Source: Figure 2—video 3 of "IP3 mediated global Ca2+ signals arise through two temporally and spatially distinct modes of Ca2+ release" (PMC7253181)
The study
The authors image cytosolic calcium in cultured human HEK293 cells while calcium is released from the endoplasmic reticulum through IP3 receptors. They use fluctuation analysis to look for brief, local release events (puffs) that a large cell-wide signal could hide.

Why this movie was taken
Other recordings used light-released IP3; here one wild-type HEK293 cell gets a roughly 5 s local puff of carbachol (CCH, 10 µM), a muscarinic receptor agonist, from a pipette in calcium-free medium. TIRF microscopy, so only signal near the plasma membrane is seen. Left: fluorescence ratio (ΔF/F0) of the dye Cal520, brighter when calcium rises. Right: standard deviation (SD) of rapid fluorescence fluctuations at each pixel over a 160 ms running window, corrected for shot noise; slow, even changes are filtered out. Outlines mark the cell's TIRF footprint. Below, whole-cell traces are drawn in step with the images: cyan, ratio; yellow, SD. Bar labelled CCH, carbachol. Time axis 0–50 s. Scale bar 10 µm.

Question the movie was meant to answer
How do overall calcium and rapid local calcium fluctuations change over time and across the cell when carbachol is applied?

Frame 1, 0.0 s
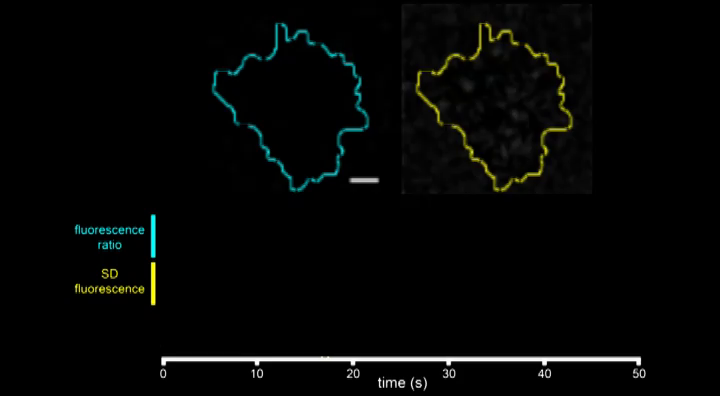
The HEK293 cell stores calcium in its endoplasmic reticulum, where SERCA pumps hold it far above the roughly 100 nM typical of resting cytosol. Carbachol will act on muscarinic receptors, which couple through Gq to phospholipase C; this enzyme cuts PIP2 in the plasma membrane to make IP3. IP3 receptors in the ER open when they bind both IP3 and calcium, so one open channel can recruit its neighbours within a cluster. From other work, such clusters produce puffs lasting tens to hundreds of milliseconds, and release can spread into a cell-wide wave. Because the medium lacks calcium, any rise should come from internal stores rather than entry. The experiment asks whether release during the global rise stays punctate, and when and where: Cal520 ratio reports total calcium near the membrane, while SD picks out its rapid flicker.

The cell is now at rest, with no carbachol yet marked. Its footprint shows no ratio signal above baseline, so the IP3 receptors are presumably almost all closed. The SD map holds only faint, scattered mottling, slightly stronger inside the cell but also present outside it, which is more likely leftover noise than puffs.

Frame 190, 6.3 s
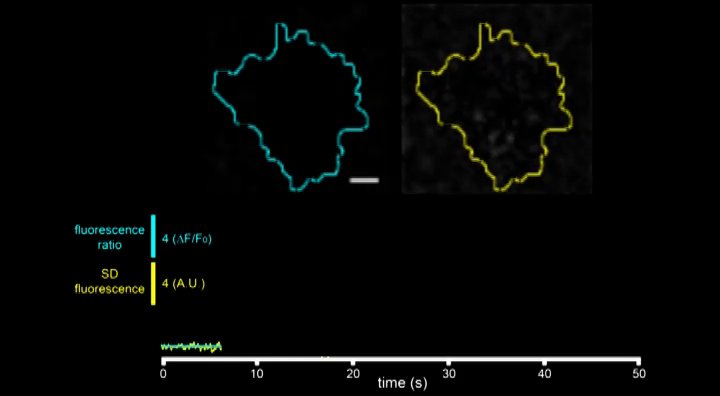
The cell stays at rest through the first six seconds: its IP3 receptors release no detectable calcium near the membrane, and no carbachol has yet been marked. The whole-cell Cal520 ratio runs flat, so whatever leaks from the ER is presumably matched by SERCA reuptake and by export across the plasma membrane, with no net gain in the cytosol.

The SD trace only jitters about its baseline. Faint specks inside the footprint change place from moment to moment, and the few near the lower middle of the cell at 6.3 s are no stronger than those seen earlier elsewhere, which supports reading them as residual noise; a rare, very small spontaneous release cannot be excluded. This quiet stretch sets the reference: a later climb in SD well beyond this jitter would mean rapid, local release rather than background flicker.

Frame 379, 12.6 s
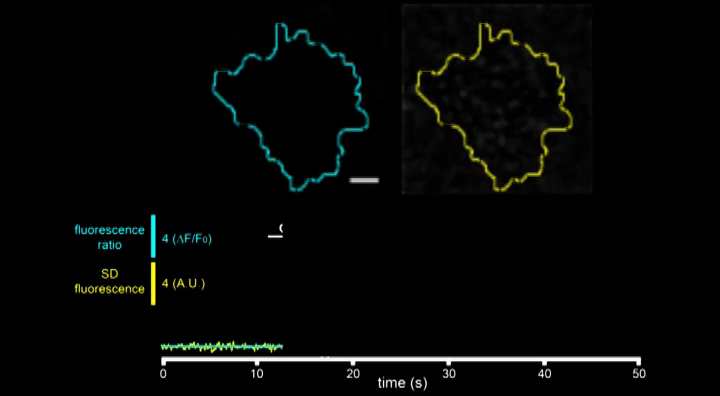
Carbachol has started to reach the cell, but the cell has not yet answered with any broad calcium release. The bar marking the puff begins at about 11 s, and some 1.4 s later the Cal520 ratio is still flat and whole-cell SD stays within its resting jitter. One weak, compact SD focus does stand out in the lower middle at 12.5 s, stronger than any resting speck, and it is gone within 0.1 s. It may be a first, isolated puff, but a single weak flash cannot show that carbachol caused it.

A lag is expected from a receptor pathway. Carbachol must first diffuse from the pipette and bind muscarinic receptors. Gq must then activate phospholipase C, and IP3 must build up faster than it is broken down until enough IP3 receptors are primed. In other HEK293 cells, puffs began about 3 s after 10 µM carbachol was added (PMC5702060). Those steps are probably under way now, but neither signal reports IP3, so they are unseen. The silence also argues against the pipette flow itself disturbing calcium: the start of the puff alone caused no jump.

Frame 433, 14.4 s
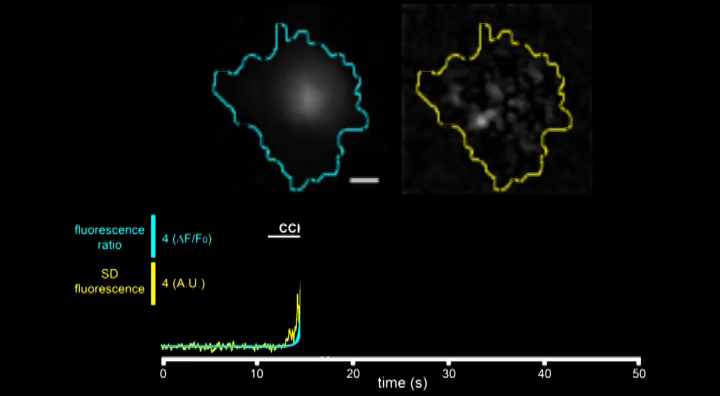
IP3 receptors have begun releasing calcium, first as brief local events and then as a steep, broader rise. About 2 s after the carbachol bar starts, two neighbouring sites flash in the lower middle of the cell at 13.1 s while the Cal520 ratio is still almost flat. Others follow nearby, and a site near one edge flares at 13.4 s and fades within about 0.3 s, as expected of puffs.

From about 13.8 s the ratio accelerates into a smooth central glow. At 14.2-14.3 s a group of some five or six compact foci lights up in the lower middle together, and whole-cell SD climbs steeply; by 14.4 s one focus dominates there, with weaker patches elsewhere. Released calcium is probably sensitizing neighbouring receptors as IP3 keeps rising, so clusters recruit one another. Because SD rose first, brightness alone cannot explain it.

The strongest flicker lies roughly 10 µm or more from the centre of the glow. Calcium there may be pooling from many sites, or coming from deeper ER whose release reaches the membrane already smoothed by diffusion; these frames cannot separate the two.

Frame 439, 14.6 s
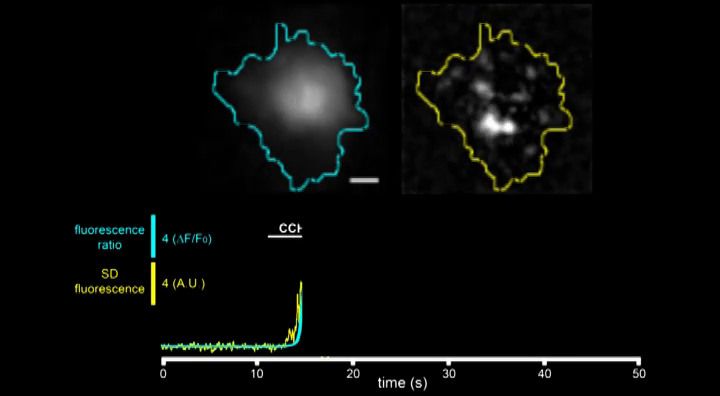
IP3 receptors now release calcium strongly enough to flood much of the cell, yet part of that release remains punctate. In about 0.2 s the Cal520 ratio climbs almost vertically, and its central glow brightens and spreads outward, while the lower lobe lags. Meanwhile the SD signal sharpens from diffuse mottling into a few sites. The strongest, in the lower middle, has stayed active since 14.4 s and now shows two neighbouring foci about 6 µm apart; other patches, including one near an edge, flare and fade.

That persistent site probably holds clusters firing repeatedly or in quick succession, with released calcium helping to trigger their neighbours. It still lies about 10 µm from the centre of the glow, where flicker is weaker, so SD is not simply following brightness. A fast advancing calcium front might leak through the filter, but should give a band or ring, rather than these compact foci.

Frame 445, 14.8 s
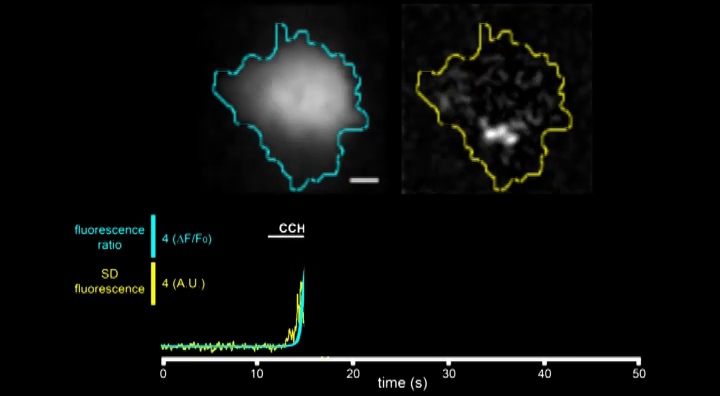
Punctate release is now falling away while the cell's overall calcium still climbs. In about 0.2 s the whole-cell SD drops to less than half its peak, yet the Cal520 ratio keeps rising as the glow widens toward the cell edges. Most flickering sites have faded to a faint mesh, so calcium still entering the cytosol must arrive more smoothly, perhaps from receptors that stay open or from deeper ER. Calcium inhibition of IP3 receptors or local store depletion may be ending the puffs. Dye saturation could mute flicker at the centre, where brightness gains little.

The lower-middle site persists, but its foci have shifted about 4 µm toward the dim lower lobe, a pace of roughly 20 µm/s. This fits clusters being recruited in sequence as calcium reaches them. A steep calcium edge leaking through the filter explains it poorly: the ratio now rises fastest in a ring around the centre, most steeply on the side-lobe side, and regions rising just as fast as the lower middle show only about a fifth of its SD.

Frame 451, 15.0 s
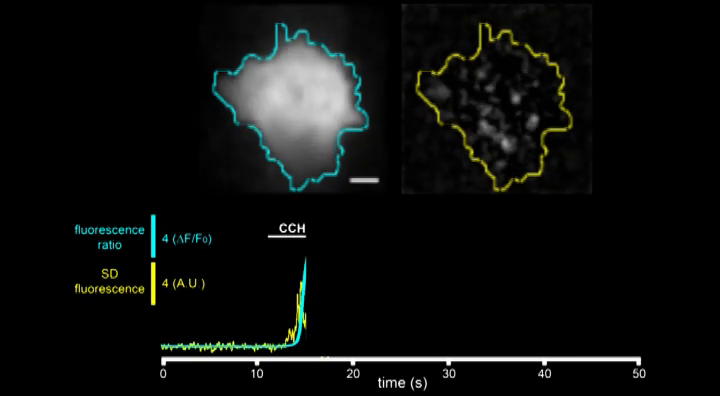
The cell's punctate release has lost its dominant site, while calcium keeps spreading into the regions that lagged. The bright lower-middle foci collapse within about 0.1 s, leaving weaker, scattered spots there and toward the cell's middle and one side. Whole-cell SD stays at or below half its peak, with only a small rebound, while the Cal520 ratio climbs to roughly 7 ΔF/F0. Some clusters therefore probably still fire, but they contribute less and less of the flicker as calcium accumulates.

Most of the gain is now peripheral: the side lobe brightens strongly and the lower lobe begins to fill, while the centre changes little. Calcium is probably diffusing outward and being released regeneratively by receptors along its path. The lower lobe fills without a continuous SD band, which favours local release over a simple front for the earlier compact foci. A broad, faint SD patch in the side lobe, where calcium now rises fastest, could however be the rapid rise itself leaking through the filter.

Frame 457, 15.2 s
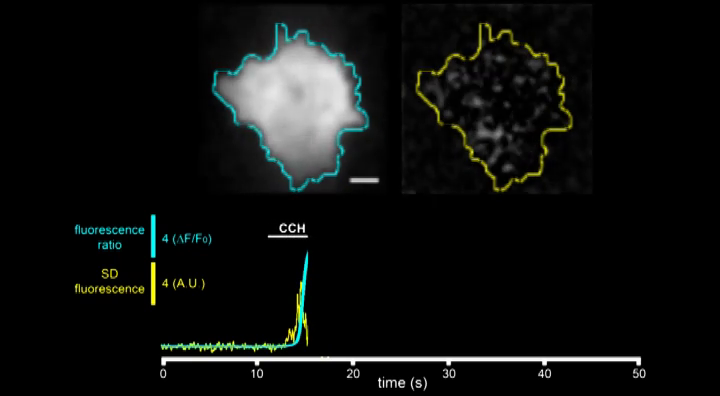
Calcium is still entering the cytosol, but rapid local release has almost stopped registering. Over about 0.2 s the whole-cell Cal520 ratio rises by about 1 to a little over 8 ΔF/F0, while SD falls back toward its resting level with carbachol still marked. The lower lobe fills most and the side lobe also brightens, so calcium is now reaching regions that lagged.

The scattered SD specks keep rearranging and no strong focus lasts. With whole-cell SD so low, most of them may be noise left after shot-noise correction of a brighter cell. A weak patch in the lower middle could still be local release or the steep rise there.

The continuing rise suggests smoother release, or spread from deeper ER. Dye saturation may mute flicker in the bright centre, but explains less well the low SD in the dimmer lower lobe. Receptor inhibition and store depletion remain indistinguishable.

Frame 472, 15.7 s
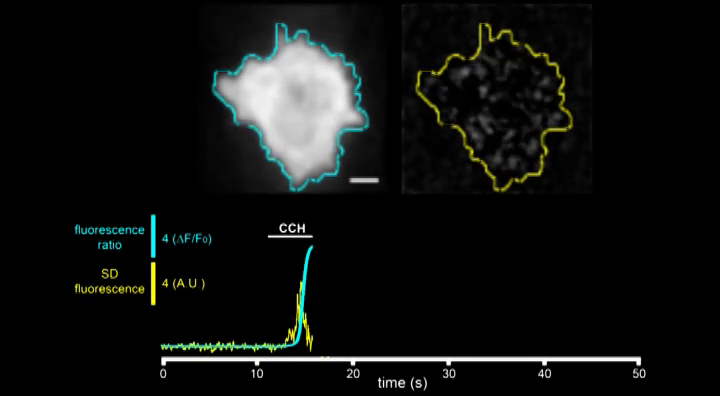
The cell's calcium is approaching its peak as net delivery into the cytosol slows, with carbachol still marked. The whole-cell Cal520 ratio gains only about 1 ΔF/F0 in 0.5 s, as much as it gained in the 0.2 s before, and reaches just over 9. Release is probably now nearly matched by SERCA reuptake and export across the plasma membrane, although dye saturation could also flatten the curve.

The cell does not crest everywhere at once. The centre, which filled first, stopped brightening at about 15.2 s, while the lower lobe, which reached half its height about 0.8 s after the centre, is still filling. The side lobe and margins now outshine a rounded central region, though the dimmer centre need not hold less: thickness, organelles or resting dye signal could lower its ratio.

Whole-cell SD stays around resting level, and faint clusters, including one in the lower middle at 15.4 s, dissolve within about 0.1 s. The specks persist although the steep rise has slowed, which supports reading them mainly as residual noise. Any release that continues is probably smooth, or below detection near the membrane; the absence of flicker does not show that IP3 receptors have closed.

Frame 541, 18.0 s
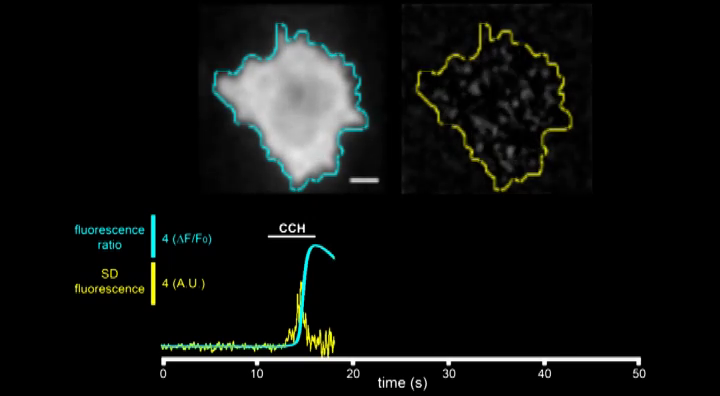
The cell has passed its calcium peak and is now clearing calcium faster than the stores release it. The Cal520 ratio crests at about 9.4 ΔF/F0 near 16.1 s, roughly as the carbachol bar ends, then slides to about 8.2 by 18.0 s, far more slowly than it rose. SERCA and plasma-membrane pumps are probably removing calcium as release wanes; in calcium-free medium, exported calcium cannot readily be replaced. The close timing does not prove that agonist removal caused the turn, since IP3 should outlast the puff briefly and stores may already be depleted.

The decline starts in the centre, where the rise began. By 18.0 s the centre has lost about a fifth of its peak, while the lower lobe, which crests only near 17 s, has lost about 6%. Each region thus seems to run through its own release and removal in the order in which calcium reached it.

Punctate release does not visibly resume. The SD trace jitters more widely than at rest, but swings below baseline as well as above, and its specks keep rearranging. That fits imperfectly subtracted shot noise in a brighter cell, though weak puffs could hide within it.

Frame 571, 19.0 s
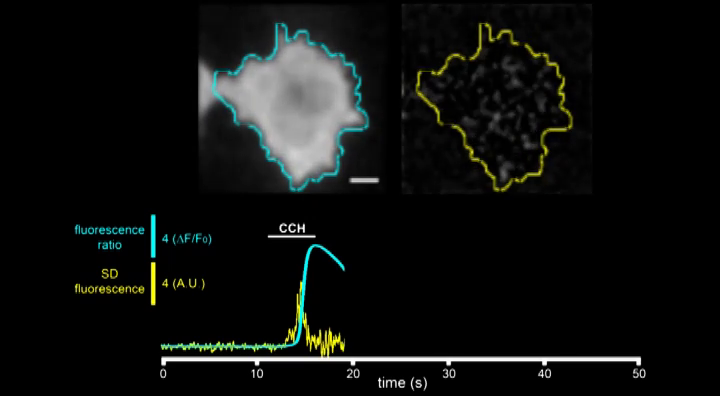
A neighbouring cell now starts its own calcium rise while the outlined cell keeps clearing calcium. The neighbour, only partly in view beyond the side lobe, first shows near 18.2 s and brightens steadily to 19.0 s, about 2 s or more after the carbachol bar ends. It probably received less agonist, or received it later, or built up IP3 more slowly, so its receptors crossed threshold late. HEK293 cells can be coupled by gap junctions (PMC11346430), so IP3 or calcium passing between the cells is possible. However, no fresh rise crosses the side lobe: only its extreme tip brightens, together with the neighbour and probably from the neighbour's light, while the rest keeps dimming. At most, faint SD specks appear there, too weak to call puffs.

In the outlined cell, the Cal520 ratio falls from about 8.2 to 7.2 in 1 s, steeper than just after the peak, with the centre still ahead of the lower lobe in its decline. Pumps are increasingly outpacing release, as expected if IP3 is falling or the stores are running low. SD specks keep rearranging without a lasting focus, so punctate release does not visibly return as calcium drops.

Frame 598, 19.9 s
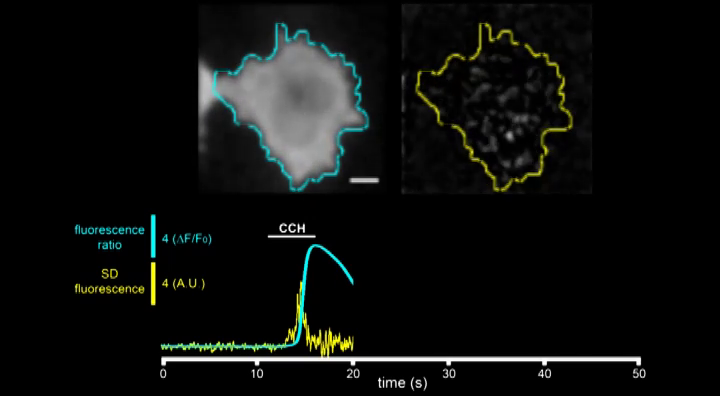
The outlined cell is clearing calcium still faster: its Cal520 ratio drops from about 7.2 to 6.0 in 0.9 s, with the centre leading and the lower lobe lagging. Pumps working alone would normally slow as calcium falls, so the steepening suggests that residual release is still shutting off, probably as IP3 is broken down or the stores run low. Dye coming out of saturation could also steepen the curve.

The neighbouring cell brightens until about 19.6 s, outshining the outlined cell, and has just begun to dim by 19.9 s. The body of the side lobe facing it keeps dimming, so no calcium visibly spreads back across the contact, and each cell seems to follow its own release cycle.

Brighter, compact SD foci appear in the middle and lower middle from 19.2 to 19.5 s, and again at 19.9 s, within about 2 µm of the site that flashed first at 13.1 s. They stand above the other specks of this bright cell, so weak puffs are possible, but each lasts only about 0.1 s and whole-cell SD does not rise. Its swings are narrower than near 17 s as the cell dims, which supports shot noise as their main source.

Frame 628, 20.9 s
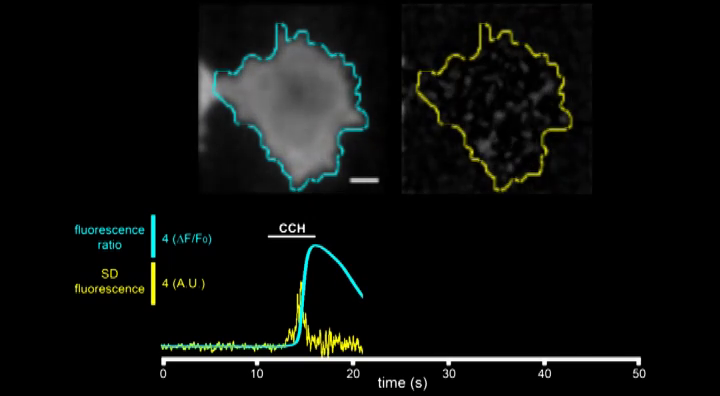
The outlined cell has cleared about half of its calcium signal, and its decline is no longer accelerating. The Cal520 ratio falls from about 6.0 to 4.7 in 1 s, nearly the same rate as just before, so residual release has probably largely shut off and removal now sets the pace. I earlier said that pumps alone should slow as calcium falls, but SERCA and plasma-membrane pumps working near saturation could hold a steady rate, so this slope does not prove that release has stopped.

The centre still leads: it passed half of its own peak at about 20.3 s, while the late-filling lower lobe has not yet done so and is slightly brighter than most of the cell. The neighbouring cell is now clearly dimming, which fits its own, later release cycle.

SD patches appear briefly in the lower middle and then beside the lower lobe, but none persists and whole-cell SD stays near baseline. Falling calcium alone has therefore not clearly brought back puffs.

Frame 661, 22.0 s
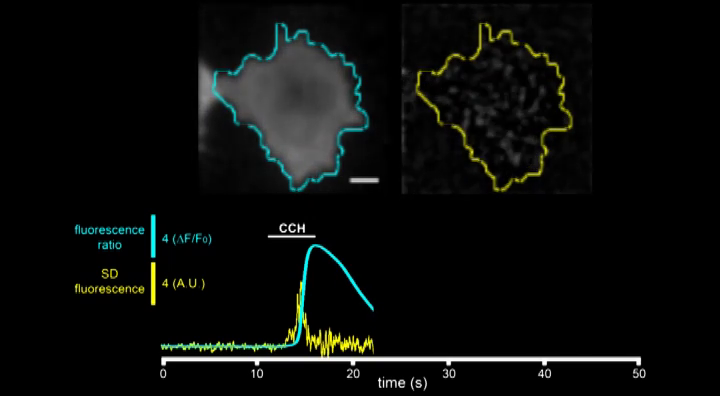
Both cells are now clearing calcium. In the outlined cell, the Cal520 ratio falls from about 4.7 to 3.5 in 1.1 s, leaving a little over a third of the peak. The fall may be slightly slower than in the previous second, though the difference is close to what can be read from the trace. Such easing would fit SERCA and plasma-membrane pumps leaving saturation as their substrate declines, with little release opposing them.

The neighbouring cell has dimmed further while staying the brighter of the two. Its delayed rise and fall supports a separate release cycle. The outlined cell dims throughout, its rounded centre darkest; the lower lobe passes half of its peak only near 21.9 s, some 1.5 s after the centre, so its longer lag in clearing, not new release, keeps it slightly brighter.

SD specks reappear in the lower middle near 21.8 and 22.0 s, but shift position without raising whole-cell SD above its jitter. Weak puffs cannot be excluded, but none is resolved.

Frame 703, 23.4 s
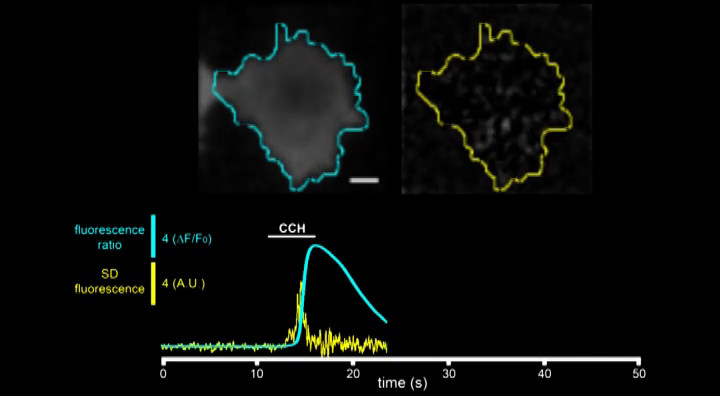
The cell's calcium removal is now clearly slowing as less calcium remains to be pumped. The Cal520 ratio falls from about 3.5 to 2.3 in 1.4 s, roughly 0.9 per second against about 1.3 near 20-21 s, and the trace has begun to bend toward baseline. This firms up the easing I was unsure of at 22.0 s. It fits SERCA and plasma-membrane pumps dropping below saturation with little release opposing them, although a weak residual leak would also flatten the tail. The traces cannot show how much calcium returns to the ER and how much is lost to the medium.

All of the footprint dims, the centre still ahead of the lower lobe, as does the neighbouring cell, which remains brighter because it started later.

An SD speck in the lower lobe at 22.3 s is gone by 22.5 s, and others reappear in the lower middle through 23.4 s. Their return near the earlier active site leaves weak release possible, but whole-cell SD stays within its jitter, so puffs have not detectably resumed.

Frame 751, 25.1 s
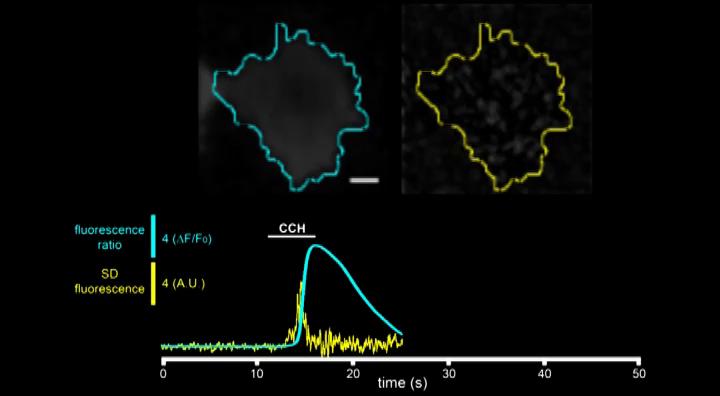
The cell has cleared nearly 90% of its peak calcium signal, and punctate release is very probably returning. The Cal520 ratio falls from about 2.3 to 1.1 in 1.7 s, roughly 0.7 per second, so removal keeps slowing as the pumps have less calcium to work on. The footprint and the neighbouring cell both dim, with the neighbour still brighter.

A compact SD focus appears in the lower middle at 23.8 s, at a spot that flashed during the rise. SD specks gather around it at 24.2 s into a focus that is strongest at 24.5-24.6 s and gone by 24.8 s. Whole-cell SD lifts slightly above its recent jitter at about the same time. Shot noise should shrink as the cell dims, yet these foci stand out more than the earlier specks, so clusters are the better explanation. They may be firing again on leftover IP3, as calcium inhibition eases or stores refill. The lift is small and no matching bump appears in the ratio, so little calcium is involved.

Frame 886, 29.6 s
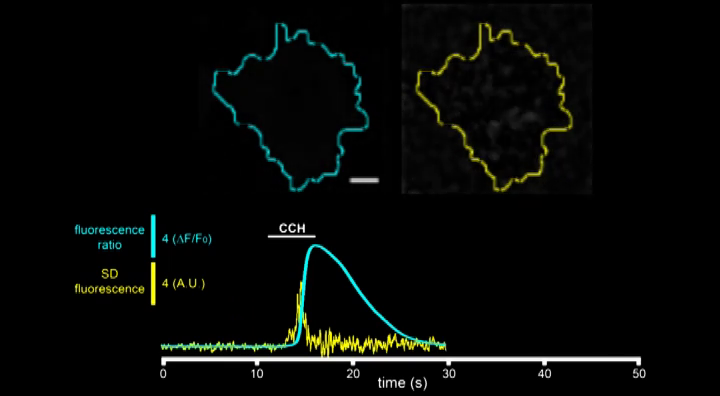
The cell has cleared nearly all of its calcium signal, and puffs have returned at a handful of sites. The Cal520 ratio falls from about 1.1 to roughly 0.1 in 4.5 s with an ever-shallower tail, as expected when SERCA and plasma-membrane pumps run short of cytosolic calcium. The neighbouring cell fades to near background too.

Compact SD foci flash in the lower middle at 25.5, 25.9, 26.8, 27.0, 28.2, 28.5 and 29.2 s, each for about 0.1-0.3 s, from several spots within a patch roughly 10 µm across. The 28.2 s flash is the strongest, and it comes from the very site that fired first at 13.1 s. At 28.8 s a site near the side-lobe shoulder, about 20 µm away, flares within 2 µm of the edge site seen at 13.4 s. Such repeats at fixed places, far above any speck before carbachol and now in a dim cell, cannot readily be noise. In other HEK293 cells, too, puffs recur at immobile sites (PMC5702060).

Residual IP3 is probably triggering clusters recovered from calcium inhibition, with some calcium back in the ER. Whole-cell SD barely lifts and the ratio shows no new rise, so release is too sparse to recruit a wave.

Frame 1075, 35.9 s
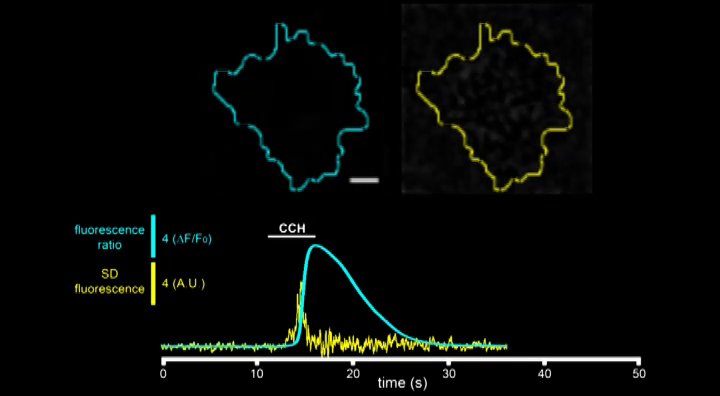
The cell's overall calcium is back at its starting level about 20 s after the carbachol bar ended, but its puffs go on. The Cal520 ratio loses its last 0.1 or so and then runs flat on the pre-stimulus baseline, so leak and the small remaining release are presumably balanced by SERCA reuptake and export. No second rise follows.

At 30.4 s two sites about 10 µm apart in the lower middle flash together, and whole-cell SD makes a brief upswing. The first-firing site flashes again at 31.2 and 32.9 s, and neighbours flash at 32.0 s and, more weakly and then more strongly, from 33.9 to 34.5 s. About a third of this interval shows a focus clearly above resting level, against less than 1% before the response. Then, from about 34.8 s, only diffuse mottling is left.

Because the same sites repeat, these are puffs rather than noise. They imply that IP3 is still raised enough to open some clusters and that the ER near them holds releasable calcium. Each puff stays isolated, so calcium no longer carries excitation from cluster to cluster; lower IP3 or only partly refilled stores could explain this, and the movie measures neither.

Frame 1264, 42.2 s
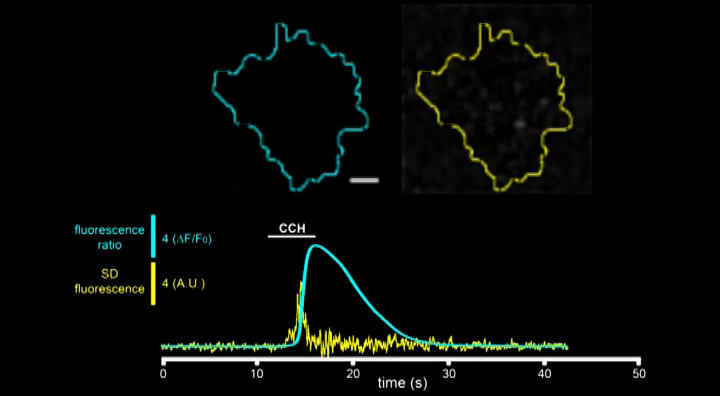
The cell's overall calcium stays at rest, while several sites in the lower middle keep producing puffs. One site fires from 36.7 to 37.1 s, long enough to suggest repeated openings, and whole-cell SD makes a small upswing at about the same time. A neighbour flashes at 37.6 s. Another, about 10 µm from the first, fires at 38.2, 38.9 and 39.1 s, a short train from one place. Weaker flashes follow at 40.2 and 40.9 s, then a clearer one at 41.8 s; a faint spot at 42.2 s lies about 2 µm from the site of that train and may be a last small release. At this low dye brightness, shot noise explains such repeats poorly.

The Cal520 ratio remains flat on baseline, so each event adds too little calcium to register cell-wide and recruits no wave. Repetition at fixed sites, some 20-26 s after the carbachol bar ended and far more often than before it, points to leftover IP3 rather than chance opening, though the movie cannot measure IP3. The later flashes are mostly weaker, as expected if IP3 is now draining away.

